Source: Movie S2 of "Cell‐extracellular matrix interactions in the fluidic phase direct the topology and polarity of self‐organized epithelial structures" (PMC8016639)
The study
The authors culture MDCK II (dog kidney epithelial) cells on a layer of basement membrane (BM) gel (Matrigel), with the medium above containing no added ECM, dilute soluble BM or soluble type I collagen, and follow how the cells arrange themselves and whether they develop apicobasal polarity.

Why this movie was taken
It is the soluble BM condition, with 2% BM (diluted Matrigel) in the medium. Single cells were seeded on the gel. Red is H2B-mCherry (nuclei); green is gp135-GFP (podocalyxin, an apical membrane marker). One panel, time-lapse epifluorescence, one frame every 22 min over several days; no clock is printed. In the paper, such images are maximum-intensity projections of z-stacks (21 planes, 4.5 µm steps), so objects at different heights can overlap. Medium was changed every day, which may cause jumps in position or focus. No scale bar is given.

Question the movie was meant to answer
How do the cells position themselves over time with soluble BM in the medium, and does the distribution of gp135 relative to the nuclei change, and if so when?

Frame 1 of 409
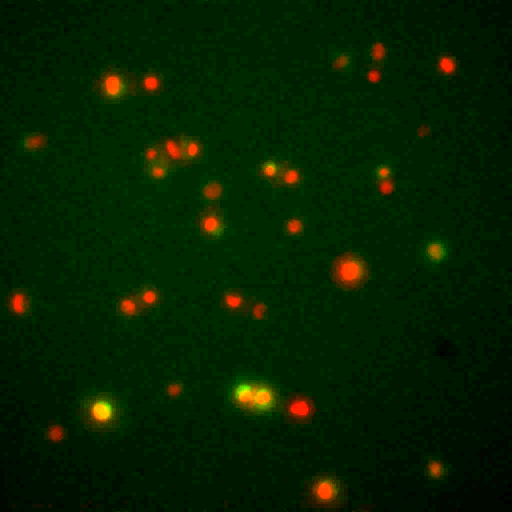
MDCK II cells are kidney tubule epithelial cells that, once in contact with one another, normally build a sheet or cyst with a basal face on matrix and an apical face toward fluid. Matrigel supplies laminin and collagen IV, which integrins read as a basal cue, while podocalyxin (gp135), an anti-adhesive sialomucin, marks the surface that becomes apical. In other MDCK work, small groups without matrix around them carry gp135 on their outer surface, and groups embedded in matrix internalise it and deliver it to a shared lumen between cells. Here the gel lies beneath the cells and dilute BM bathes their upper surfaces, so the experiment asks whether that second source of matrix redirects the apical side and changes how the cells group.

At the start the cells have not formed a tissue. H2B-mCherry nuclei are scattered singly or in pairs, with one loose group of about four; the pairs could be recent daughters or neighbours that landed together. gp135-GFP varies from cell to cell: faint in many, strong in a few, where it forms a haze or an off-centre patch beside the nucleus. No common lumen or continuous apical surface is visible. The variation probably reflects uneven reporter expression, and because the projection flattens height, overlap with a nucleus cannot place gp135 inside the cell.

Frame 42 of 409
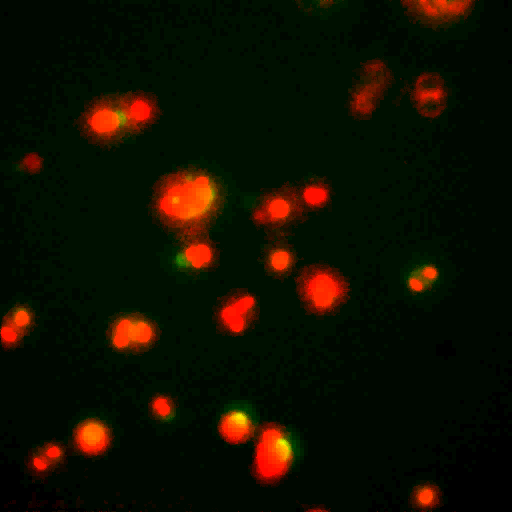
Over about 15 hours the cells divide and gather with their nearest neighbours, turning scattered singles into small, tight clusters. Several lone cells now have two nuclei, so division supplies part of this growth. Merging supplies the rest: the loose group of four took in a neighbour early and then rounded into a compact mass, while the strongly gp135-positive pair split, one member joining a newly divided neighbour. The compaction probably reflects E-cadherin adhesion and cortical tension. Most cells keep their relative positions, and the shared displacement looks like gel or stage drift, so long-range migration is not evident.

gp135 is now concentrated on one side of several clusters, often as a cap facing away from the nuclei. This suggests early polarity with an outward apical side, although one small group has gp135 between its nuclei, possibly a shared apical site. A consistent inward switch is not visible. Defocus midway and brighter nuclear signal now prevent comparing gp135 levels or counting nuclei accurately.

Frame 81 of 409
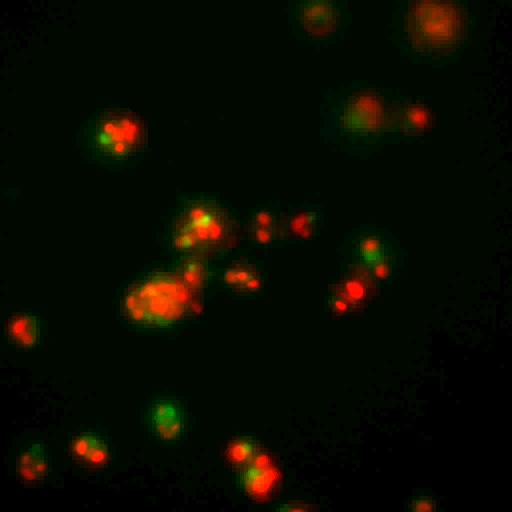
Whole clusters are now moving together and fusing, so assembly has gone beyond division and contact between immediate neighbours. Over about 14 hours, the central groups first linked into a chain; its lower part and two neighbouring groups then coalesced, mostly within a few hours, into one many-nucleated mass still joined to the upper group by a thin string of cells. One cell left this chain and apparently joined a formerly lone neighbour. Elsewhere, a pair and a nearby cluster approached each other and touched, a relative movement that drift cannot explain. Crawling, traction through the soft gel, or both could draw them together, with cadherin contacts probably holding them.

gp135 is mixed rather than uniformly outward: it lies between nuclei in the approaching pair and as a streak within the upper central group, but at the edge of the upper-left cluster and along part of the fused mass. Inner apical sites may be forming, though height overlap leaves this unproven, and fusion may be rearranging polarity. Clearer nuclei partly reflect reduced glare.

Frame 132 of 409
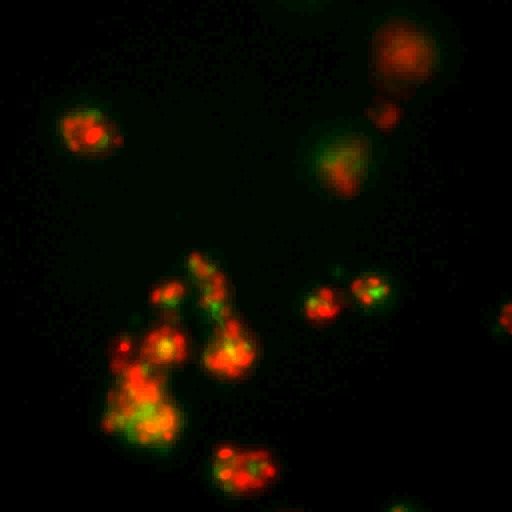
The clusters are now pulling neighbours into larger assemblies, and these keep remodelling instead of settling into rounded masses. Over about 19 hours, the left-hand group crossed to the fused mass and joined it. The mass then loosened into lobes, a curved chain and a separate round cluster. The gp135-rich group met the chain's lower end and merged with another group formed by two lower-left neighbours. The upper central group absorbed small groups beside it, then drew out into a strand ending in a bulb. Such stretching suggests collective crawling and tension through cell junctions and gel. Contact alone does not ensure fusion, since the right-hand pair and its neighbour are again two distinct clusters.

gp135 is more often internal: in the round cluster it shifted over roughly six hours from one edge to a centre ringed by nuclei. This suggests local apical inversion or rotation of the cluster, with height overlap still a caveat. The upper-left cluster retains peripheral gp135, so any switch is not synchronous.

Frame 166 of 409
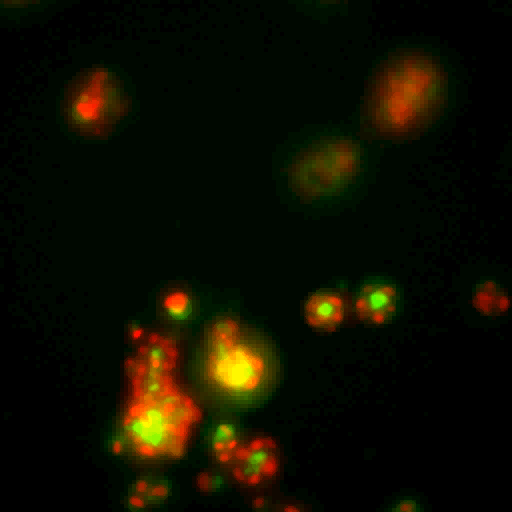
Many clusters are now concentrating their apical membrane inside, the clearest evidence so far of a switch to inward polarity. In the right-hand pair, the right member already held an off-centre gp135 patch among its nuclei and moved it to the middle within about 2 hours; the left member's patchy gp135 became a steady central core by about 6.5 hours. Both cores then stayed within rings of nuclei for the rest of the 12 hours, although the right one still wandered slightly, which makes rotation or overlap less likely. Integrin signalling from BM now reaching outer surfaces probably drives podocalyxin endocytosis and delivery to a shared inner site, as β1-integrin does in Matrigel-embedded MDCK doublets [PMC11609601]; an open lumen is not resolved.

The central bulb pushed out a side arm, retracted it within a few hours and rounded up around a gp135 band that became a bright core. Thickening may exaggerate that brightness. Its upper strand broke off, then rejoined. The round cluster fused with the lower-left mass, where several gp135 foci suggest multiple apical sites not yet merged. The bottom group briefly touched this mass, then split into smaller clusters. One small upper cluster keeps gp135 at its edge, so switching remains asynchronous.

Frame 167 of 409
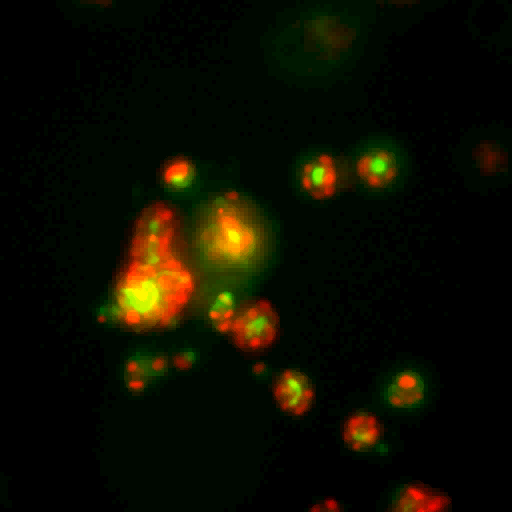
The clusters have not migrated together. Almost the whole population jumped by the same amount within one frame while keeping its spacing, so this is repositioning, probably at a medium change, and it brings new clusters into view while the upper-left one leaves it. The tissue's organisation survives: the right-hand pair still has gp135 cores ringed by nuclei, and the small cluster above the fused mass still has gp135 at its edge.

The newly visible clusters support asynchronous inward polarisation. One holds a curved internal gp135 band between its nuclei, perhaps an elongated shared apical surface, another has only a faint central signal, and a third has diffuse gp135. The fused mass also shows a thin gp135 seam in its right lobe, possibly joining apical sites, though refocusing may have revealed it. The central core now looks smaller and dimmer, so some of its earlier brightness was probably defocus or thickness. Only a few loosely held cells shifted relative to their neighbours, perhaps displaced by fluid.

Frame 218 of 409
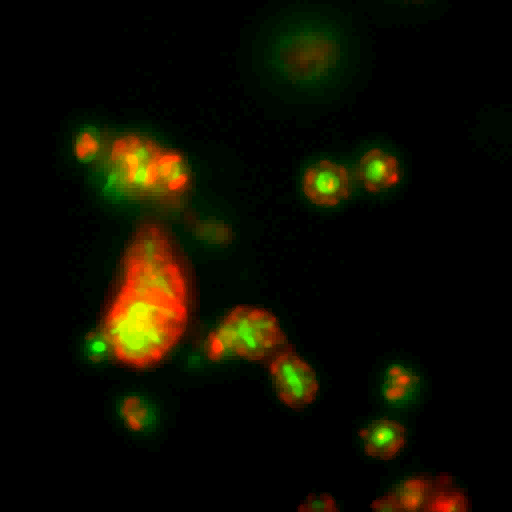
Inward polarity is now consolidating into cyst-like order, although assembly continues. Over about 19 hours, the left member of the right-hand pair enlarged its gp135 core within a more regular ring of nuclei. The lower-right cluster turned its faint central signal into a bright core, and the curved gp135 band nearby straightened into a bar. These cells are probably expanding and aligning shared apical surfaces, perhaps around lumens, though fluid-filled space is not resolved.

The fused mass smoothed into a teardrop with several internal gp135 streaks, suggesting its apical sites remain only partly connected. The small cluster beside it merged with its inward-polarised neighbour, which then elongated and touched the cluster carrying the bar; their cores remain separate. The central group apparently moved up into the small upper cluster, leaving a remnant, though defocus obscures this transfer. That assembly carried a gp135 rim partway through and now has mixed patches. The upper member of the lower-right pair still has peripheral gp135, so inversion remains incomplete, perhaps because small or newly fused groups lag.

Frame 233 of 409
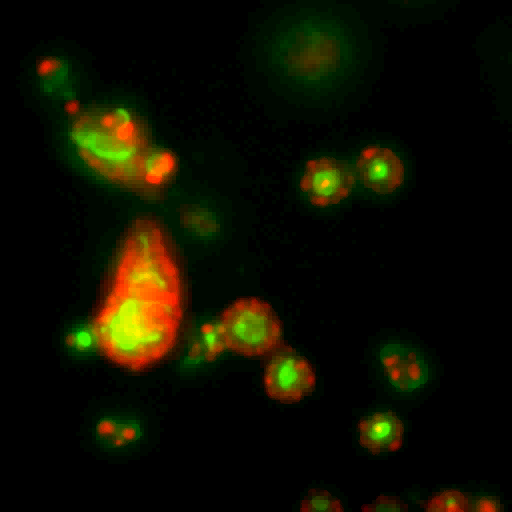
Inverted clusters are now rounding into cysts, and one sheds cells as it does so. Over about 5.5 hours, the elongated cluster beside the fused mass pinched off a few cells with their own gp135 foci at its fused end, while the rest became a sphere. Its gp135 bar and streaks opened into a rounded domain with a brighter rim inside a ring of nuclei. This suggests that apical patches have joined around a small lumen, although fluid is not resolved. Its neighbour also rounded, with its bar becoming shorter and broader. The earlier merger was therefore incomplete or reversible; cells that had not joined the shared apical surface may adhere less firmly.

The upper-left assembly gathered its mixed gp135 patches into a long curved band, with intermediate shapes shifting, so apical consolidation, rotation or both could contribute. A small group crawled away from it, drawing out a thin gp135-bearing link. The upper member of the lower-right pair still carries gp135 outside its nuclei, so outward polarity persists there, while the fused mass keeps separate internal streaks.

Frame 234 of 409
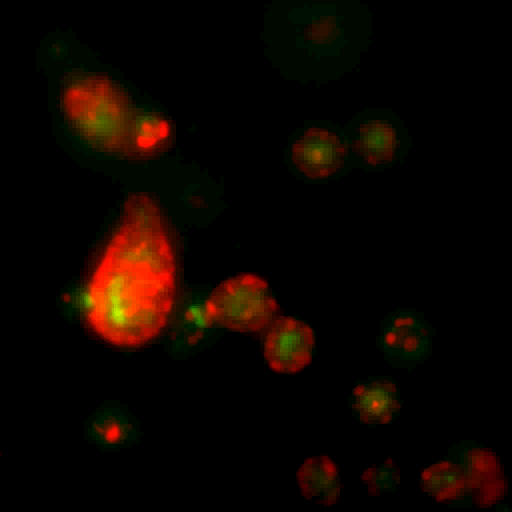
The clusters have not lost their inward polarity, although gp135 dims in nearly all of them within one 22 min frame. It falls to a similar fraction, roughly a third to a half, in most separate clusters, which is implausible for synchronous podocalyxin removal and fits a change in how the signal was recorded. gp135 levels before and after this frame therefore cannot be compared. Most of the population also shifts together, about 24.5 h after the previous jump, which fits a daily medium change. The organisation survives: the two touching clusters beside the fused mass and the right-hand pair still have nuclei around central gp135, and clusters newly in view at the bottom show faint central signal too.

The small lower-left group barely follows the shared shift, and its nuclei now look bunched, so fluid probably displaced or turned weakly anchored cells. The fused mass keeps its teardrop shape, and its broad gp135 area, which had been saturated, now resolves into a streak within a fainter patch, so its apical surface need not have narrowed. The rim I read as a possible small lumen was subtle, and the weaker signal can no longer resolve it; its loss is not evidence against a lumen. Peripheral gp135 in the upper member of the lower-right pair is now too faint to judge.

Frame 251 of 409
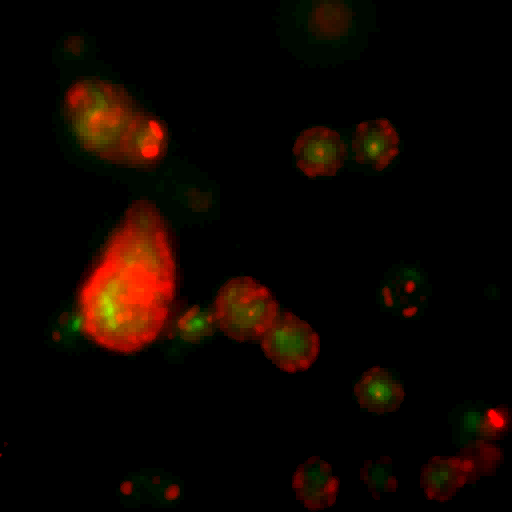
Inward polarity is consolidating again over about 6 hours, while small groups stay mobile. In the smaller member of the right-hand pair, diffuse gp135 gathers into a compact core within a clearer ring of nuclei. The lower cluster of the lower-right pair also has a brighter core and more even nuclei, although sharper focus may contribute to both. The lower of the touching clusters broadens its gp135 domain, which could be an expanding apical surface, but no lumen is resolved. The cores of these two clusters remain separate despite close contact.

Groups with few cells lag. The upper member of the lower-right pair keeps rearranging its nuclei, with faint gp135 still outside them. Near the bottom right, bright nuclei with adjacent gp135 pull away from an inward-polarised cluster, drawing out a strand, probably by crawling against cell adhesion. The lower-left group moves away and its bunched nuclei separate, consistent with active respreading, though a change in its orientation is possible. The fused mass barely changes, keeping its separate gp135 streaks.

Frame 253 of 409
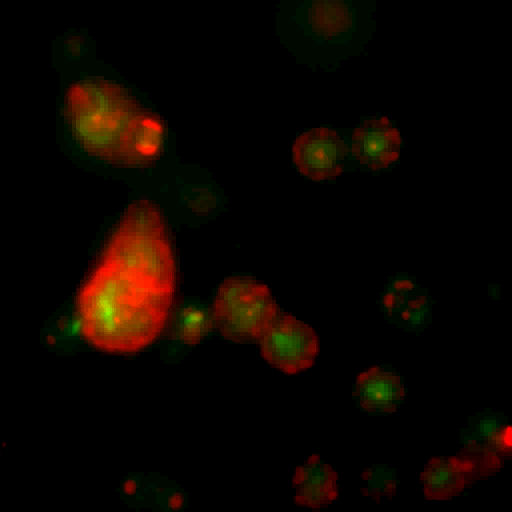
The inward-polarised clusters hold their organisation over these 44 minutes, while small groups rearrange quickly. The right-hand pair, the touching clusters and the lower cluster of the lower-right pair keep central gp135 within rings of nuclei, and the fused mass keeps its separate streaks. A brief surge in nuclear signal across the population is probably an exposure effect rather than a change in histone.

In the upper member of the lower-right pair, peripheral gp135 moves to nearly the opposite side within one 22 min step, as the nuclei change places, and stays outside them. Rotation or tumbling of the whole group explains this more simply than removing and rebuilding the apical surface, so it is not inversion. Small MDCK groups are known to rotate by crawling on matrix. The few cells beside the fused mass also reshuffle around their gp135 focus, though overlap prevents judging its polarity.

Near the bottom right, the bright-nucleus group keeps travelling outward with gp135 on its trailing side, suggesting active crawling.

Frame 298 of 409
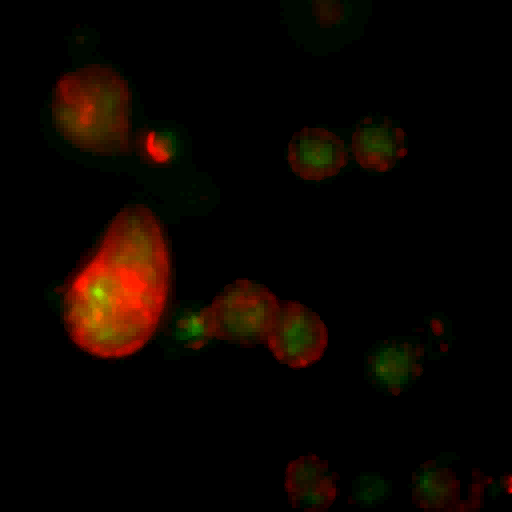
Inward-polarised clusters are maturing over about 16.5 hours, while small groups still change partners or polarity. In the left member of the right-hand pair, the compact gp135 core broadens to fill the centre inside a thin ring of nuclei, and its neighbour changes similarly. This fits an expanding apical surface, perhaps around a lumen, though no fluid space is resolved. The touching clusters pivot against each other without merging their cores.

The upper-left assembly rounds up as a bright-nucleus pair separates from it. That pair first turned with gp135 between its nuclei; over a few hours the nuclei then bunched toward the assembly, leaving gp135 on the far side. Tumbling in depth or loss of the shared apical site could explain this.

In the fused mass, a gp135 streak lengthened, then shortened to a focus, so its apical surface is probably still remodelling or tilting. The lower-right groups approach each other; the lower one's gp135 spreads and its nuclear ring looks uneven, but nuclear signal across the whole population drops by about a fifth early on and stays low, so nuclei there may be under-recorded rather than lost, and inward polarity cannot be judged either way.

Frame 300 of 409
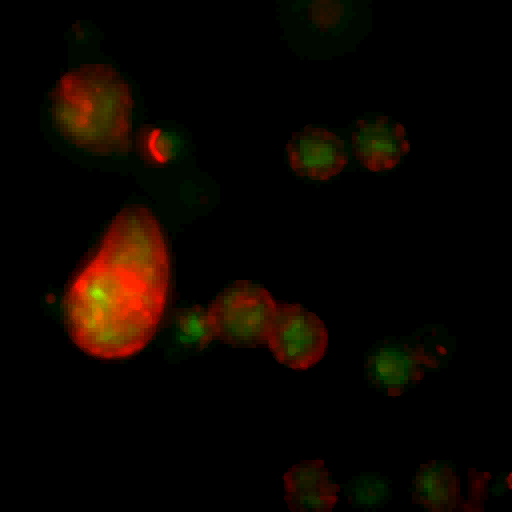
Small groups are still rearranging over these 44 minutes, while the larger inward-polarised clusters keep their order. In the lower-right pair, cells of the upper group move toward the lower cluster, and their nuclei now bridge the gap that remained between them. This is probably crawling followed by cadherin contact, but earlier groups touched and separated, so it does not yet show fusion. Faint gp135 remains on the upper group's far side.

The bright nuclei beside the upper-left assembly thin from a lumpy crescent into a smooth arc, with gp135 still on the concave side. The group may be turning, or its nuclei may be pressed aside by an expanding apical compartment; the projection cannot distinguish these.

In the right-hand pair, the right member's diffuse gp135 sharpens into a short central bar, while its neighbour keeps a broad core. The fused mass's gp135 focus lengthens slightly, consistent with continuing apical remodelling or tilting. No lumen is resolved.

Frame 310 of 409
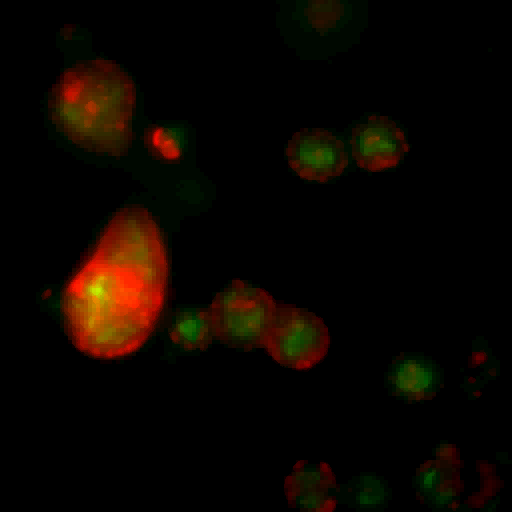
The lower-right groups meet but do not fuse, so the nuclear bridge seen earlier was a transient contact. Over about 3.7 hours the upper group's nuclei press against the lower cluster for roughly an hour, then detach and spread as the groups separate. Crawling probably outpulled immature cadherin junctions. The lower cluster's gp135 now overlies central nuclei and reaches its edge, with no clear outer ring; nuclear signal is still weak across the population, so hidden nuclei, tilting or overlap could explain this as well as incomplete inversion.

A bright-nucleus group, perhaps the one that crawled away earlier, travels in from the right and reaches the bottom-right cluster, so small groups remain able to find new partners.

Beside the upper-left assembly, the smooth nuclear arc separates into distinct nuclei with gp135 still on one side, favouring turning over steady apical expansion. The small group beside the fused mass gathers irregular gp135 into a compact core flanked by nuclei, mostly in the last 44 minutes, suggesting late inward polarisation or rotation. The larger clusters keep their internal gp135.

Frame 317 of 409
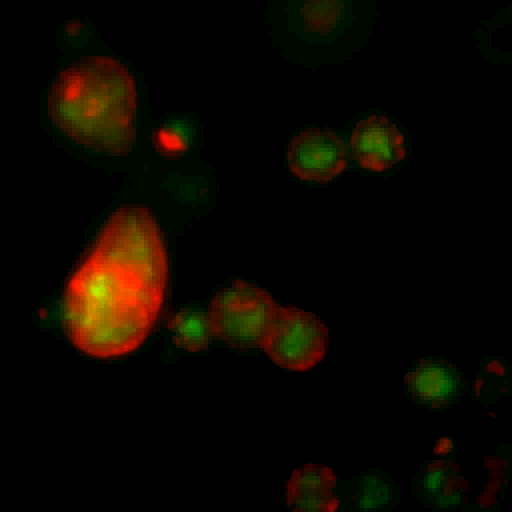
Small groups keep moving while the established clusters hold still. Over about 2.6 hours, the lower cluster of the lower-right pair travels steadily after the upper group without touching it, although most other clusters barely move. Both move the same way, so they may be crawling, or riding on gel that is being pulled locally. The lower cluster is probably polarised inward: when nuclear signal briefly rises across the population, about 1.8 hours in, a full ring of nuclei appears around its broad central gp135, then fades from view as the signal falls again. Its outer cells were therefore probably present but under-recorded. In the last 22 to 44 minutes, a bright-nucleus lobe separates from the bottom-right cluster, another sign of weak or immature junctions.

Beside the upper-left assembly, the distinct nuclei gather again into one smooth mass with gp135 still on the far side. This reversal supports turning without inversion. The small group beside the fused mass keeps its compact gp135 core flanked by nuclei, making inward polarisation more likely than a momentary rotation. In the right-hand pair, the right member's gp135 bar widens into a wedge, suggesting apical remodelling or tilting, while its neighbour's core persists.

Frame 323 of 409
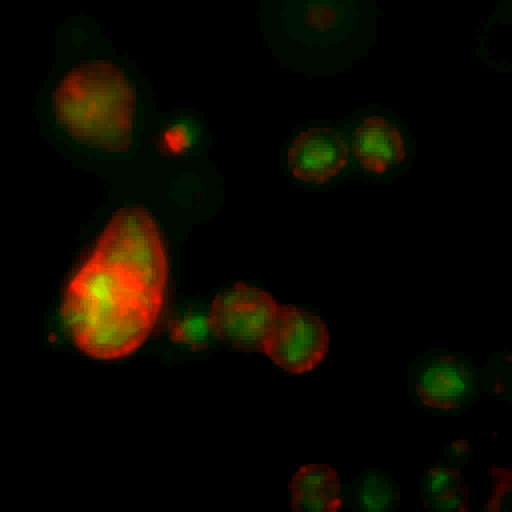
The established clusters hold their inward polarity over these 2.2 hours, while small groups keep turning and travelling. In the small group beside the fused mass, nuclei that flanked the gp135 core gather on the fused-mass side, leaving gp135 facing the neighbouring cluster. This weakens my earlier reading of late inward polarisation; the group is probably rotating or rearranging, and its apical site may be off-centre rather than enclosed.

The lower cluster of the lower-right pair keeps moving outward behind the upper group, still without touching it. Its gp135 broadens and reaches the leading edge, with nuclei seen mainly along the lower and trailing sides. Because nuclear signal is weak throughout, and a full ring showed when it was stronger, nuclei at the leading edge are more likely hidden than absent. The lobe that left the bottom-right cluster also moves outward, consistent with crawling or local gel traction.

Beside the upper-left assembly, the bright nuclei change shape but gp135 stays on the far side. In the last 22 minutes the upper-left assembly blurs while the fused mass's nuclear rim sharpens, so a focus change, not nuclear loss, probably explains the lobe's sudden dimming.

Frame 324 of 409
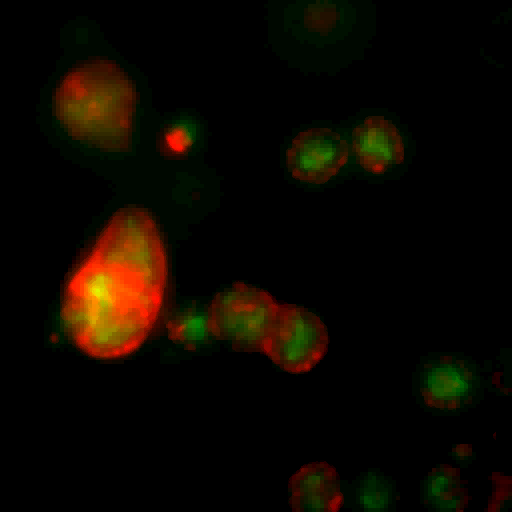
The established clusters keep their inward polarity over these 22 minutes, and nothing suggests a new switch. The right-hand pair and the two touching clusters still hold gp135 inside rings of nuclei, and the touching clusters' gp135 domains remain separate. The fused mass keeps its shape and internal gp135 streaks. Its slightly stronger nuclear signal and weaker gp135 are too small to separate from focus or exposure changes, especially as the upper-left assembly is still blurred.

Small groups make only modest adjustments. Beside the fused mass, the nuclei remain on the fused-mass side of the gp135 patch, supporting an off-centre apical site rather than an enclosed one, though overlap still limits this reading. The lower cluster of the lower-right pair advances slightly outward, with gp135 still reaching its leading edge, probably continuing its crawl or being carried by local gel traction. The bright nuclei beside the upper-left assembly bunch a little more tightly without gp135 changing sides.

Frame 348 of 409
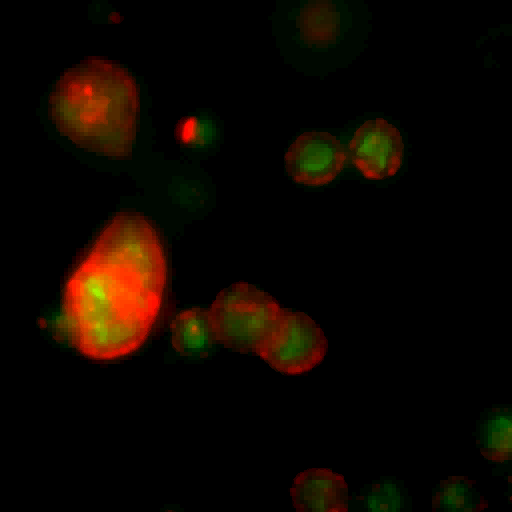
The small group beside the fused mass reorganises into what looks like a miniature cyst, some days after the larger clusters turned their apical sides inward. Within about 3 of these 9 hours its nuclei, first bunched on the fused-mass side, spread around gp135, and they still encircle it, so its off-centre apical site was probably transitional. One nucleus now overlies the core, and height overlap leaves enclosure unproven.

The left member of the right-hand pair smooths patchy gp135 into an even oval, consistent with joined apical surfaces; no lumen is resolved. The touching clusters keep separate domains. In the upper-left assembly, bright nuclei form a central loop and then blur; they could lie above the apical region or inside it.

Small groups remain mobile: the lower cluster of the lower-right pair travels outward, then turns and slows at the field edge, perhaps crawling or carried by gel. Beside the upper-left assembly, the nuclei flatten into a narrow plate with gp135 still on one side, so outward or off-centre polarity persists there.

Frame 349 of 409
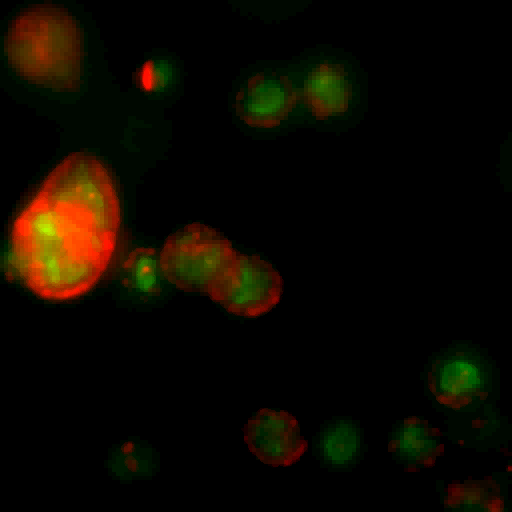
The cysts did not migrate. Nearly the whole population moved by one shared displacement in 22 min, keeping its spacing, which points to another repositioning, perhaps at a medium change. Inward polarity survives it: the left member of the right-hand pair and both touching clusters still hold gp135 inside nuclear rings, and the mini-cyst keeps its core, with one nucleus still overlying it.

The wider view helps with the cluster at the right edge, probably the lower member of the former lower-right pair. Its broad gp135 domain has nuclei below and beside it but few visible above. The full ring glimpsed around 115 h suggests that this gap is weak nuclear signal rather than missing cells, so its apical surface is probably enclosed. A newly visible small group near the bottom has two nuclei with faint gp135 spread around them, so outward polarity may persist there.

Blurring of the upper-left assembly and the right-hand pair's right member, and the rounder gp135 patch in the fused mass, are best explained by refocusing. The bright nuclear plate keeps gp135 on its far side, shifting only slightly relative to neighbours.

